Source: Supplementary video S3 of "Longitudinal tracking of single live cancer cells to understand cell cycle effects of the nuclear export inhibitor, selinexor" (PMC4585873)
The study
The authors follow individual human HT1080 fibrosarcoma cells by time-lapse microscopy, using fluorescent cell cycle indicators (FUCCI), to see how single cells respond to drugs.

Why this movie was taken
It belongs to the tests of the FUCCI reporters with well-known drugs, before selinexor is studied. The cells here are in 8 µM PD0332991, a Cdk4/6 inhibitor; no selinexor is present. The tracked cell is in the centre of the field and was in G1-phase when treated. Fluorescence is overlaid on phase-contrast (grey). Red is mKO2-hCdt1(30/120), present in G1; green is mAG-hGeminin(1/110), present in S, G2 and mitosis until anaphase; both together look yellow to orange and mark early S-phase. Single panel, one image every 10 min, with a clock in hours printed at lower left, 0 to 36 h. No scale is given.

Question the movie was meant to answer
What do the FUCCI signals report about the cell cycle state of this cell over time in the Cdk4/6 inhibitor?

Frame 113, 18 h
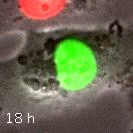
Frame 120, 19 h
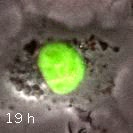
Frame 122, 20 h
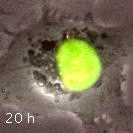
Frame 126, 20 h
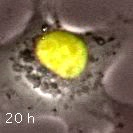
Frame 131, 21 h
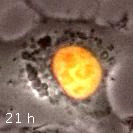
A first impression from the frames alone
Slow interphase return to a G1-like state, with a nucleolar pattern that can be followed through it. Seen: Geminin disappears over about four hours with no rounding, no division and no second nucleus, and the cell then stays Cdt1-only for about 11 h. The nucleolus-like patches recognisable at 21 h can be matched through 22, 23 and 24 h, while Geminin is being lost, and large bodies of related arrangement persist afterwards. Established: nucleoli normally disassemble in mitosis, so a conserved pattern argues against a missed division or a brief slippage. Inference: mitosis was skipped from late S or G2, and the cell is probably tetraploid. What is unexplained is why a cell that entered S-phase despite the drug then failed to divide.

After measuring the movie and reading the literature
Drug-treated cell skips mitosis, returning to a G1-like state
In one filmed cancer cell that had begun its DNA-copying phase despite a Cdk4/6 inhibitor, the cell cycle reporters slowly switched back to the G1 colour without the cell dividing, and dark nucleolus-like bodies could be followed in the same intact nucleus.

What cannot be tested comes first: this is one cell in one movie, with no DNA, chromatin, CDK2 or p21 readout, so ploidy and cause are inferred.

The observation holds for that cell. From about 17 h Cdt1 becomes visible again while Geminin is still at display saturation. Geminin then fades over about 4 h (frames 126-150), and the cell stays Cdt1-only for the last 11 h. I saw no rounding, halo, cytoplasmic spread of green or cleavage, and one intact nucleus in every frame from 108 to 155. A neighbour in the same field divides visibly at 11 h, so a mitosis would have been seen. In S1, mitotic Geminin loss takes about half an hour.

The dark, nucleolus-like bodies support this. Consecutive registration gives 0.78-0.96 for frames 108-160, and frames before and after the loss of green match directly (118 to 134, 0.76; 121 to 140, 0.70) against mirror nulls of 0.43-0.53. There are weak points. The match from 134 to 152 is only 0.53, the step at 178-179 falls to 0.53 and is matched by eye, and contrast dips at 122-128. Of two controls, S1 was too noisy; S10 collapsed to 0.25-0.28 at mitotic entry but rose again within mitosis. Correlation alone is therefore not proof; it adds to the plain view of an unrounded cell.

Aphidicolin and RO-3306 cells stay green for long periods without dividing, so failing to divide does not by itself turn a cell red. Nuclear size cannot report ploidy here: clipped red inflates area and a G2-arrested nucleus enlarges too.

What the first reader called unexplained has a published explanation. The source reports that fewer than 10% of PD0332991-treated cells enter S/G2 and revert, cites this movie, and links it to endoreduplication and p53. In 2011 FUCCI imaging showed green-to-red change without mitotic features in NMuMG cells, with 4C DNA after etoposide, and endoreplication when a Cdk4 inhibitor was given in late G1. In 2023, up to 15% of post-restriction-point cells under CDK4/6 inhibition were shown to lose CDK2 activity, reactivate the APC/C and stop at 4N, most often when treated near S-phase onset. This cell fits. A damage-driven p53/p21 route would look similar and cannot be separated.

What remains is small: landmark continuity and the visible order of Cdt1 before Geminin, in one cell with clipped green. It strengthens a known result.

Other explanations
(a) Missed mitosis or brief slippage: about 3%. For: contrast dip at 122-128. Against: HT1080 mitosis lasts about 1 h (Fig. 1 legend), about six frames; none shows rounding, and bodies and outline stay visible.
(b) Swap to another cell or a splice: <1%. Frame-to-frame continuity and no splice signature at the transition.
(c) Reporter or display artefact: about 2%. S4 and S5 stay green over long imaging, though under other drugs and display scales. Clipping affects kinetics, not the colour change.
(d) Skipping mitosis through DNA damage or replication stress with p53/p21, light included, rather than directly through Cdk4/6 loss: about 20%. Published after G2 damage in RPE1 (PMC12316910), with cyclin A2 lost over >2 h versus 10-15 min. Not separable here. 100% of untreated cells divide (Table 1), against light alone.
(e) Endoreplication with a second S-phase: not seen in the 11 h after reversion.

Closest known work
Nearest: PMC3277280 (opened), Sakaue-Sawano 2011. A Cdk4 inhibitor given in late G1 sends NMuMG/Fucci2 cells into endoreplication, giving tetraploid cells; with etoposide, green-to-red without envelope breakdown or condensation, with 4C DNA. Same phenotype and reporter principle; different cells and inhibitor; no nucleolar tracking in the parts read.
PMC10338338 (opened), Cornwell 2023: CDK4/6 inhibition in S/G2 gives exit without mitosis to 4N G0-like cells, with mechanism; CDK2 and APC/C sensors, MCF-10A and other lines.
PMC12316910 (opened at passages): G2 collapse to tetraploid G1 after DNA damage; different trigger.
PMC12871375 (abstract only): p21-driven G2 exit to a polyploid G0 state.
PMC4585873: source, opened at passages.
Left as new: only the landmark continuity and visible reporter order in one cell.

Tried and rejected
Nuclear area as a ploidy proxy: red and green areas disagree for the same nucleus; the G2-arrested S5 nucleus also enlarges (about 1600 to 2800 px), while the S2 red-arrested nucleus stays roughly 1600-2260 px, with scales and thresholds that may differ.
Exponential fit for Geminin: not attempted, display clipped.
Three-frame registration failed at 178-181 (0.38); single step 0.53; continuity there is by eye.
Registration control: S1 failed, S10 worked at mitotic entry but not within mitosis.
S5's printed clock (33 h at frame 401) disagrees with its 10-min legend, so S5 is used only qualitatively.

